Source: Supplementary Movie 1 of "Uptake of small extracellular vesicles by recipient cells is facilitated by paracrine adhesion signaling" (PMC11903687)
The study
The authors use single-particle and super-resolution imaging to study how living recipient cells interact with and take up small extracellular vesicles (sEVs) released by tumour cells.

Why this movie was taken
It is the raw data for a trajectory figure describing the behaviour of one sEV near the plasma membrane of a living PZ-HPV-7 cell (normal human prostate epithelium). The sEV comes from PC-3 human prostate cancer cells and carries the vesicle marker CD63-Halo7 labelled with the dye SF650T; the cell itself is not labelled. Illumination is at an oblique angle, and a cylindrical lens makes the spot's shape depend on its height, so z is calculated from its ellipticity. Right, "Raw movie": the source fluorescence images in greyscale, recorded at 30 Hz. Left, "3D Tracking": a plot of the particle's X and Y position in nm, with spot colour giving z on a bar from -500 (dark blue) to 500 (yellow), no unit printed. Which sign of z points into the cell is not stated. No clock or scale bar is visible in the frames supplied; playback speed is not stated.

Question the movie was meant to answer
How does a single sEV move in x, y and z over time near the recipient cell's plasma membrane?

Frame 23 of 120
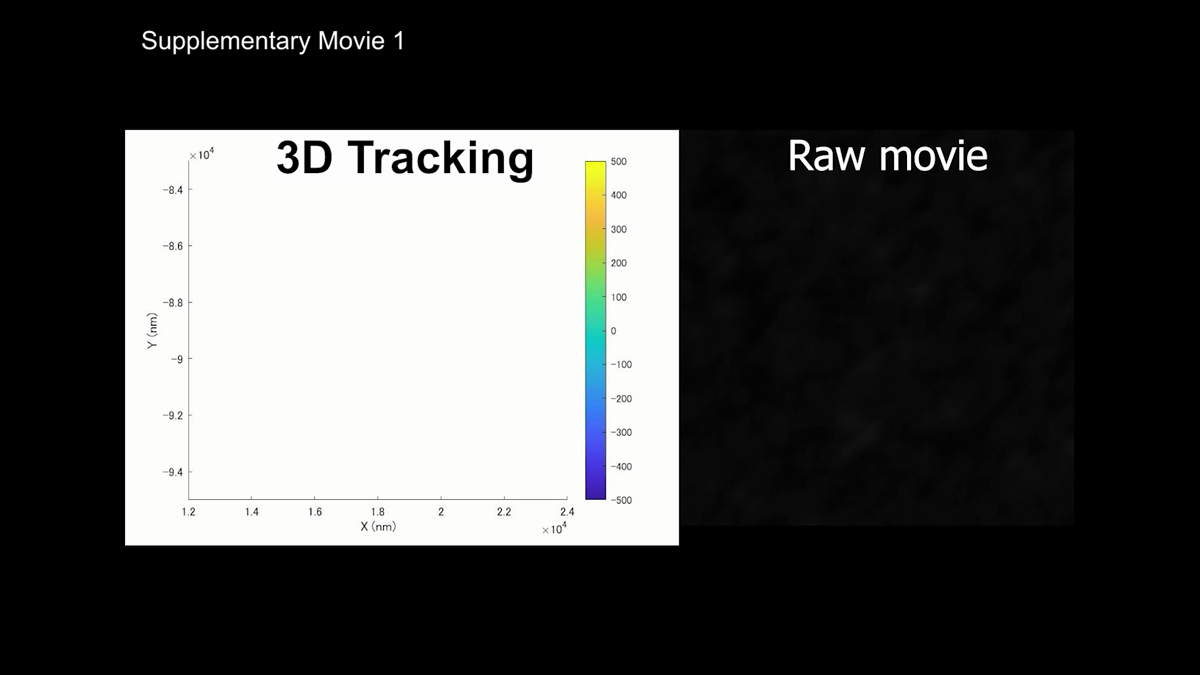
A living prostate epithelial cell (PZ-HPV-7) is being offered small extracellular vesicles from PC-3 prostate cancer cells. PC-3 vesicles measured 83 ± 19 nm across by electron microscopy in other work (PMC12042775), and those arising from multivesicular endosomes often carry the tetraspanin CD63. Here CD63-Halo7 bears the dye, so the signal reports the vesicle, while the unlabelled recipient membrane, receptors and cortex stay invisible.

In other systems, sEVs reach a cell by Brownian motion, bind through adhesion molecules (PC-3 vesicles bind laminin through integrins α6β1 and α6β4, PMC12042775), and are then mostly taken up by endocytosis (PMC11648447). Each state should move differently: a free particle of 80–100 nm would shift by roughly 0.8–1 µm in the plane per 33 ms frame and readily leave focus, a membrane-bound one should slow or become confined, and an internalised one may stay trapped or be carried by motors. The opening card gives 30 Hz for both recording and replay and calls the vesicle "attached" to the cell; following x, y and z tests that label, although the direction of z into the cell is not given.

At this moment no vesicle has been localised: the track plot is empty, and the raw image holds only faint, uneven background. The slightly brighter haze low in the field could be an out-of-focus vesicle, cell autofluorescence or noise, so neither binding nor uptake can be inferred yet.

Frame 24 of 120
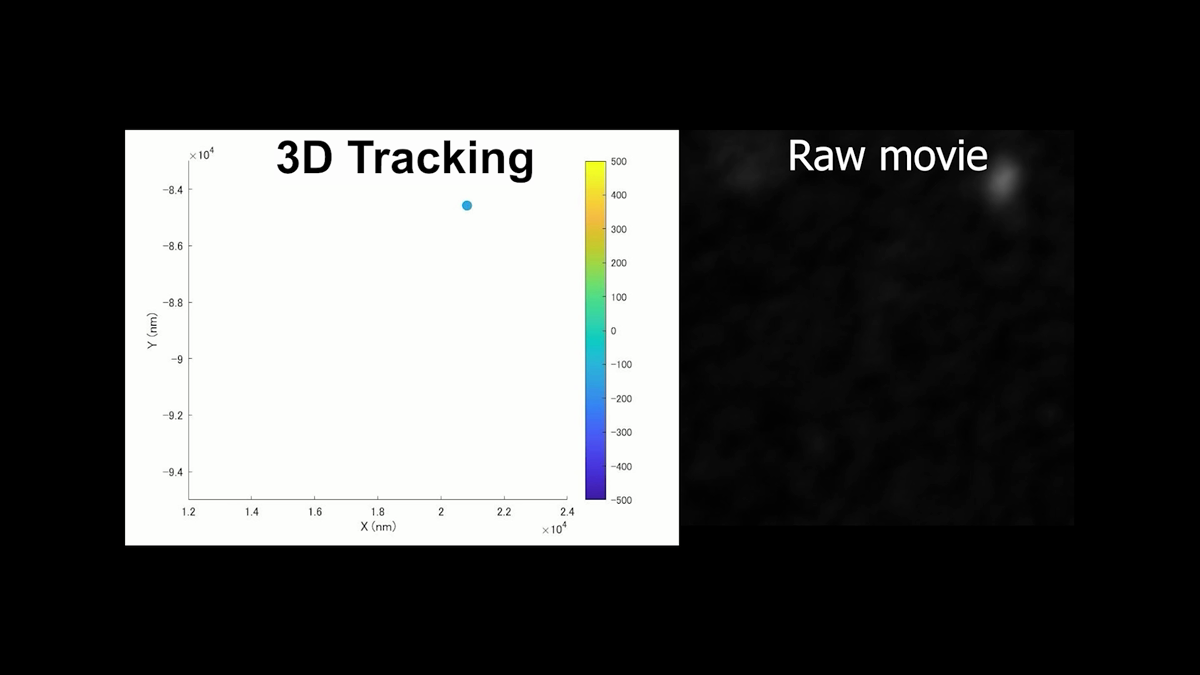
A single PC-3 vesicle is now within detection range of the prostate cell's surface: its CD63-Halo7 signal forms a distinct spot where there was only background, and the tracker assigns its first position, with z around -150 on the bar. It may have diffused in from the medium, since Brownian motion can carry such a particle into focus within one or two exposures. However, the title caption disappears at the same step, so the clip may simply start here with the vesicle already present.

One position cannot separate a vesicle bound to the membrane from one passing by. The spot's elongation mainly encodes height through the cylindrical lens, though movement during the exposure could add to it, and negative z cannot be read as entry. A fainter patch at the opposite upper edge may be a second, defocused vesicle. The earlier low haze has not persisted, which makes a stably attached vesicle there unlikely.

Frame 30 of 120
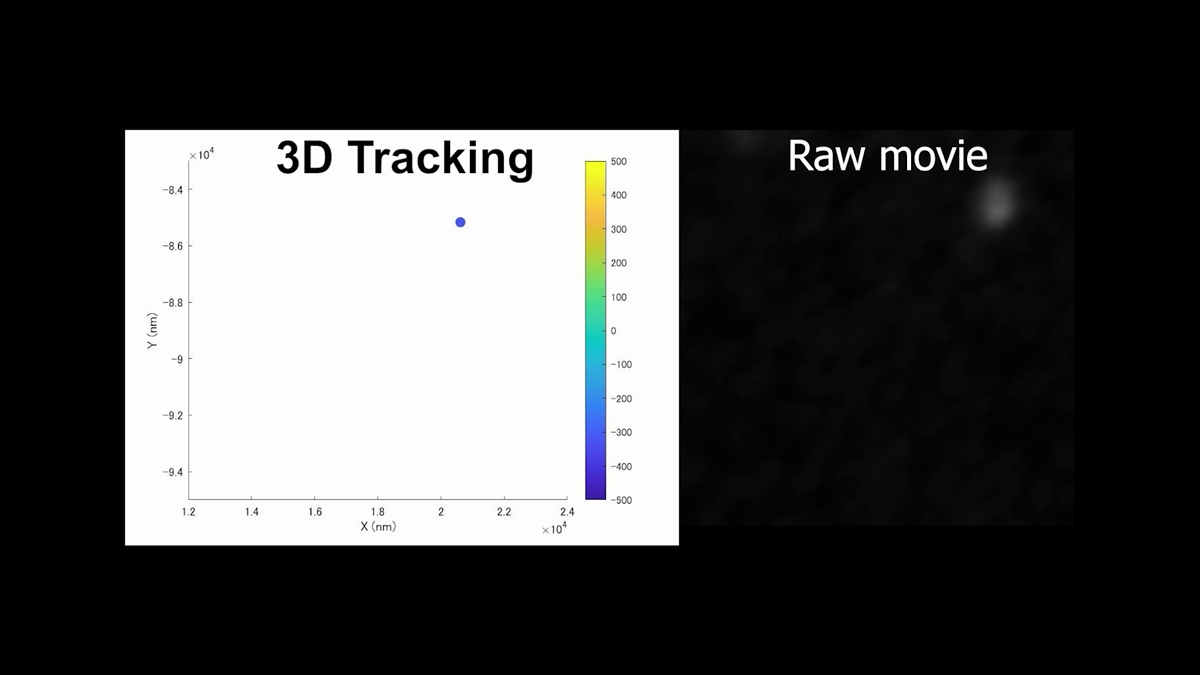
The vesicle stays within a small region beside the cell surface rather than diffusing away, moving about 0.6 µm overall by an uneven path: one step of nearly half a micrometre early on, then mostly steps of 0.2 µm or less. With one 33 ms exposure per frame, the spread of these steps suggests diffusion more than ten times slower than for a free 100 nm particle. That weakens the idea of a vesicle simply passing through open medium, yet it is not immobilised either. Loose or intermittent tethering, or drag within the glycocalyx, is probable; a larger vesicle or a cluster is also possible.

Its z falls from about -150 to near the -500 end, then recovers to about -330, as the CD63-Halo7 spot dims and broadens and then sharpens. This reversal argues against steady inward transport, although z is least reliable when the spot is faint. The patch at the opposite upper edge keeps its brightness but drifts more than 1 µm to the field edge, so it is probably a real, mobile, out-of-focus particle.

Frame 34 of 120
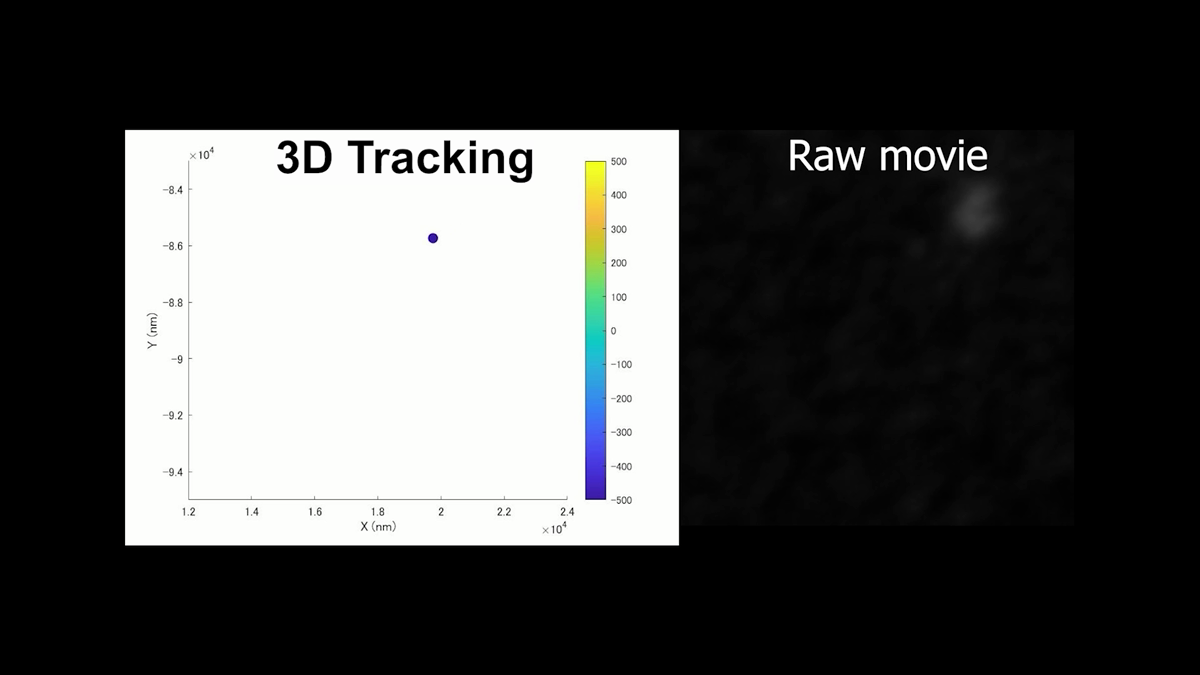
The PC-3 vesicle has become more mobile beside the cell, so the loose tether proposed earlier now looks weaker. It moves about 1 µm net in four frames, in steps of roughly 0.3–0.4 µm, and drifts the same way along x while zigzagging in y. If the movie keeps the 30 Hz timing, that is several µm per second, faster than most motor-driven endosome transport, and four steps along one axis in the same direction can easily arise by chance. Brownian motion slowed a few-fold near the membrane is therefore the more probable cause; a larger particle would also move more slowly.

Its z goes from about -330, after a slight rise, to near the -500 end of the bar, while the CD63-Halo7 spot ends dimmer and ragged. The vesicle is probably moving out of focus again, so this last position is less certain and does not demonstrate uptake. The second, defocused source is gone after the first step, consistent with an unattached particle drifting away.

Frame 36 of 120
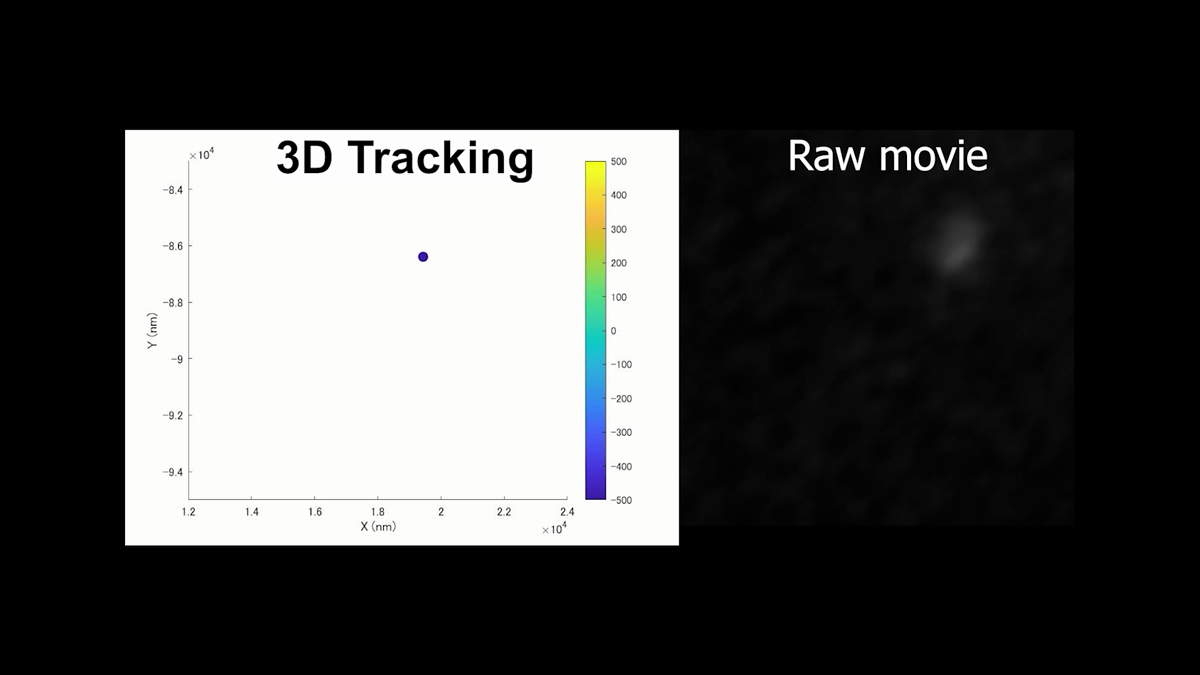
The vesicle is still moving freely beside the prostate cell, covering about 0.75 µm net in two frames, now mainly along y instead of x. At 33 ms per exposure, that is about 11 µm per second, well above typical motor-driven vesicle transport, so diffusion that is at most a few-fold slower than in open medium remains the best explanation. Two steps cannot exclude a brief weak contact with the membrane or glycocalyx.

The track puts nearly all of this movement in the first step, about 0.8 µm, then shows a near pause. The CD63-Halo7 spot shifts by about 0.4 and then 0.8 µm, the same pair of sizes as the track's previous and first steps, so the images probably run one frame behind the track. The single short step may be real, but one is too few to suggest capture by a receptor.

Its z stays near the -500 end, but the signal is not lost and becomes slightly more compact, so the vesicle did not continue out of focus as I expected. Nothing yet indicates uptake.

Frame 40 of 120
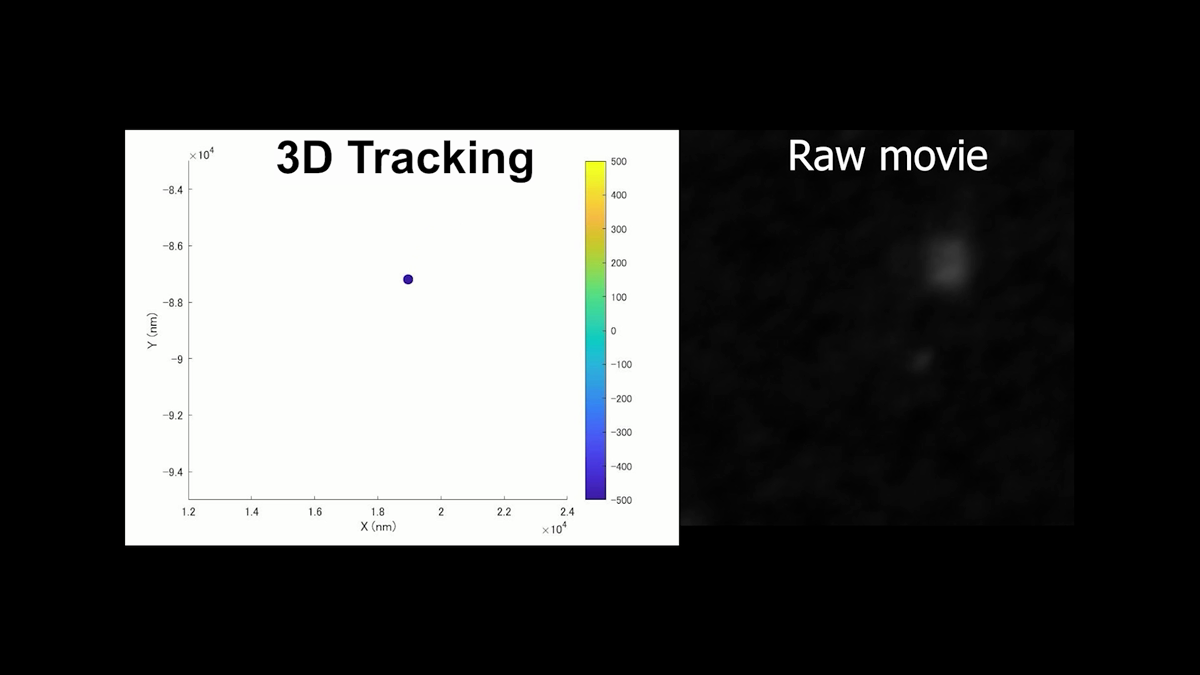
The vesicle slows again beside the cell surface without stopping: after a near pause of about 0.1 µm, it takes steps of roughly 0.2–0.4 µm, about 0.9 µm net in four frames. If these are successive 33 ms exposures, such steps suggest diffusion about ten times slower than for a free 100 nm particle, so my last limit of "at most a few-fold slower" was too strict. Drag in the glycocalyx, short weak contacts or simply a larger vesicle would all fit. Its path is fairly straight, but four steps are too few to show directed transport, and about 7 µm per second would be unusually fast for motors.

The reported z stays near the -500 end while the CD63-Halo7 spot tightens and then broadens again, so height is poorly determined here and gives no sign of uptake. A faint, smaller spot appears nearby only in the last frame; it could be another vesicle entering focus, or noise.

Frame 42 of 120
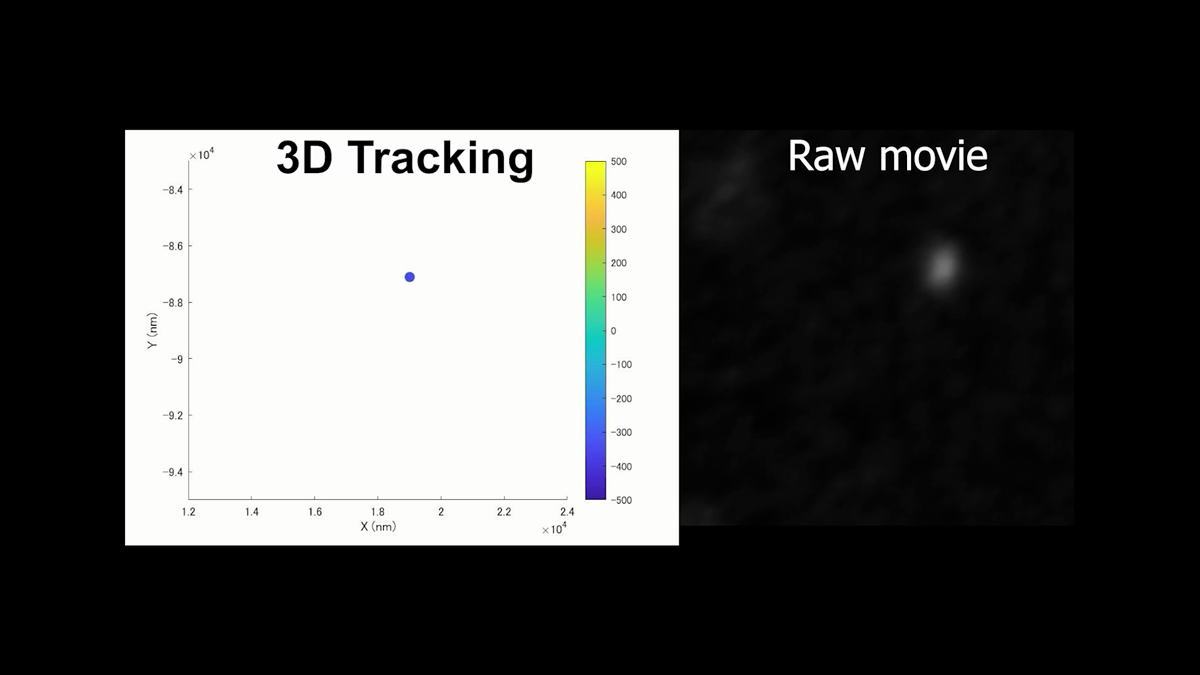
The vesicle now barely moves sideways beside the prostate cell while it comes back toward focus. The tracker gives two steps of under 0.1 µm, shorter than most so far, and z rises from near -500 to about -300, then settles near -350. The CD63-Halo7 spot becomes brighter and more compact, so the return toward focus is probably real. It is the second such reversal in z, which again argues against steady inward transport.

A short-lived contact with the membrane or glycocalyx could cause this pause. The raw spot first shifts by about 0.2–0.3 µm, which repeats the track's previous step one frame late, and then stops as well, so the stillness is real and not a fitting error. Two small steps can also occur during slow diffusion; binding would need the vesicle to stay put longer.

The faint neighbouring spot vanishes by the next frame, so it was noise or a passing vesicle. Two defocused sources lie far from the tracked vesicle: a broad haze on the upper side, where a patch was seen earlier, and another that has just come in at the lower corner. Both are probably other vesicles out of focus.

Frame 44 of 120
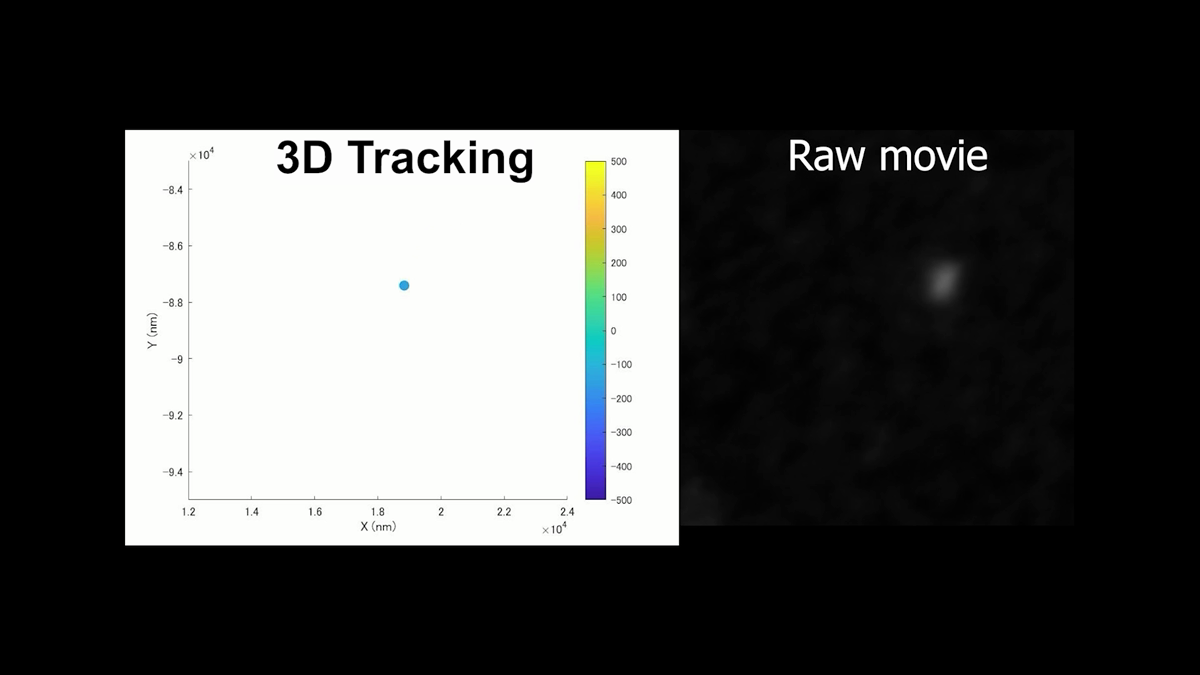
The vesicle leaves its brief pause, so capture at the prostate cell's membrane is unlikely. The track shows a step of about 0.4 µm along y, then about 0.2 µm partly back, similar to its earlier slow diffusion. A contact lasting only a few frames remains possible, but a low-mobility stretch this short can also occur by chance.

Its z rises from about -350 to -150 in the first step and then holds, close to where the track began. The vesicle has therefore moved back and forth in height with no net progress so far, as expected for wandering near a surface rather than steady inward transport. The CD63-Halo7 spot becomes somewhat shorter but also dims, so brightness alone does not confirm the rise.

The raw spot barely moves at first and makes its comparable shift one frame later, so the images again run one frame behind the track. The upper haze disappears, giving no evidence of a second attached vesicle there, while the newer one at the lower corner stays.

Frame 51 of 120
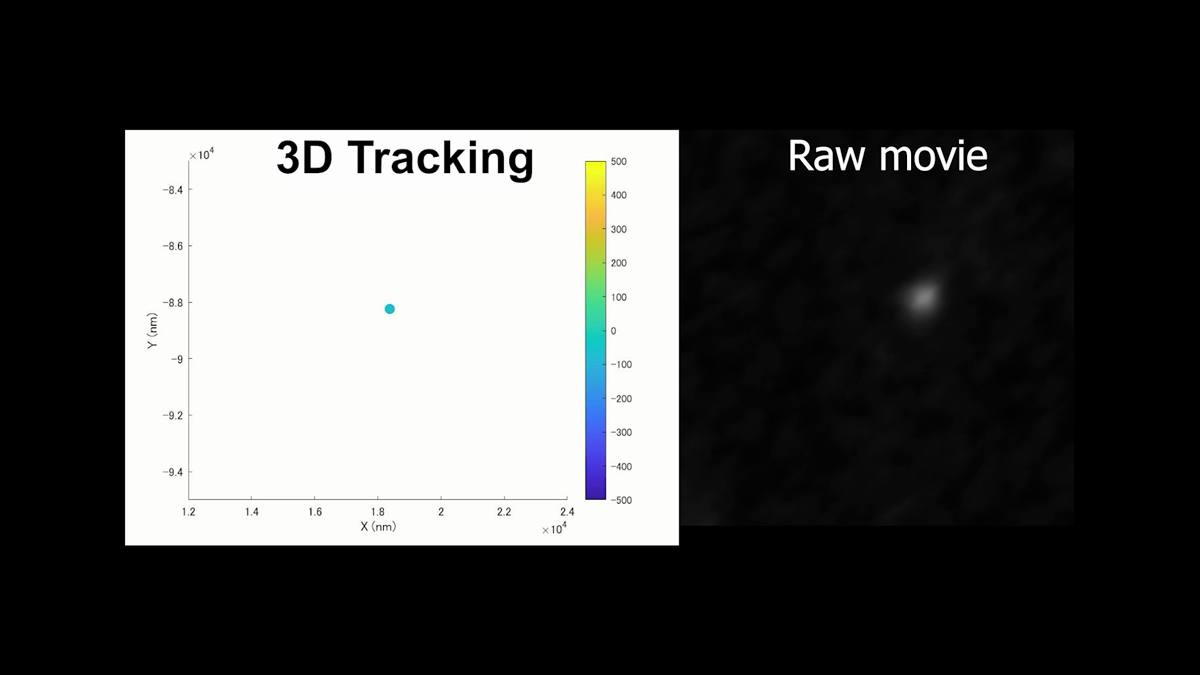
The vesicle slows sideways again beside the prostate cell, and this pause is longer than the last. After two steps of about 0.3–0.4 µm, the track stays within about 0.1–0.2 µm for some four frames, and the CD63-Halo7 spot makes the same move-then-pause one frame later. That repeated agreement, with the images one frame behind, makes the pause a real property of the vesicle.

At 33 ms per exposure, such small steps imply diffusion tens of times slower than for a free 100 nm particle. Brief contact with the membrane or glycocalyx is plausible, but at roughly 0.15 s it is too short to show stable binding, and the last step is slightly longer.

Height does not lock: z dips to about -230, rises past zero to about +140, then falls to about -70. The spot's long axis tilts and it ends compact and brighter, supporting passage through focus rather than entry.

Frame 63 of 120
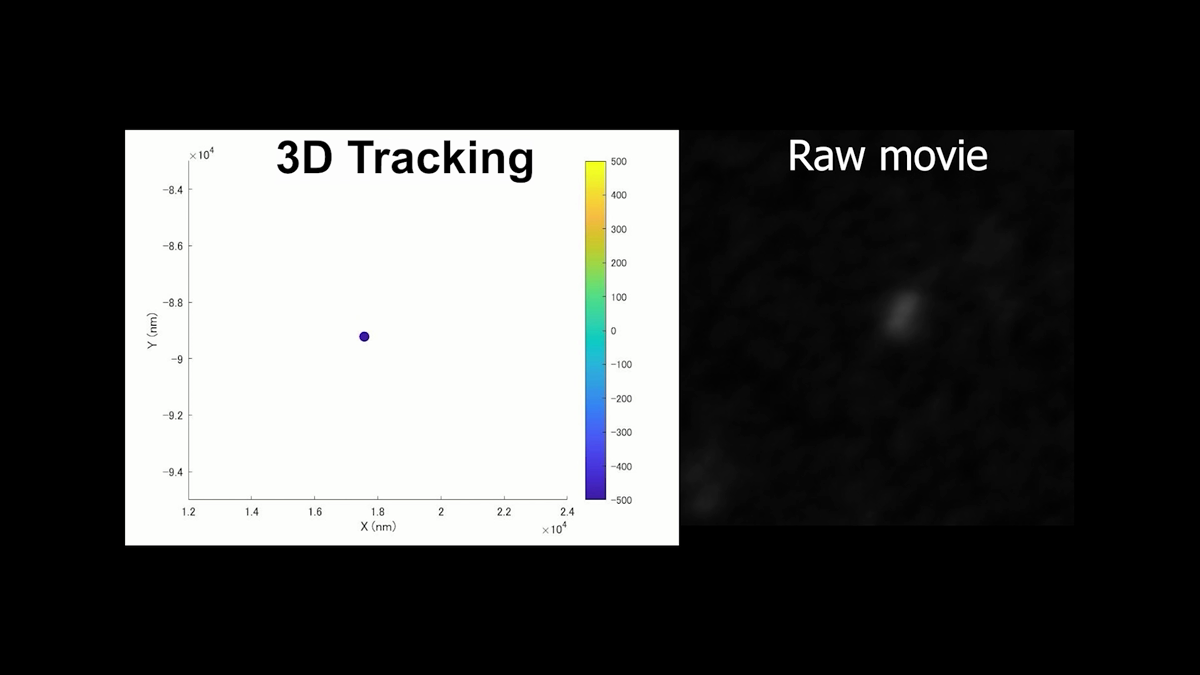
The pause ends and the vesicle wanders freely again, so the contact I proposed did not capture it. It creeps by 0.1–0.2 µm per frame at first, jumps back about 0.8 µm along y, resumes, creeps again for about three frames, and ends with three jumps of about 0.7 µm per exposure. Its net displacement, about 1.3 µm in 12 frames, is close to what a random walk with steps of this size would give, so no motor or membrane flow is needed for this stretch. At 33 ms per exposure, diffusion averages roughly three to five times slower than for a free 100 nm particle, which fits hindrance near the cell surface or a larger vesicle.

Its z crosses zero once more, then drops to near -500 by about frame 59 and stays in that range. The CD63-Halo7 spot broadens and dims, then becomes elongated, supporting a real change in focus. This is its third visit to that end, so it is not yet evidence of uptake.

The faint haze at the lower corner is present through most of this stretch, so a persistent defocused particle is probable there.

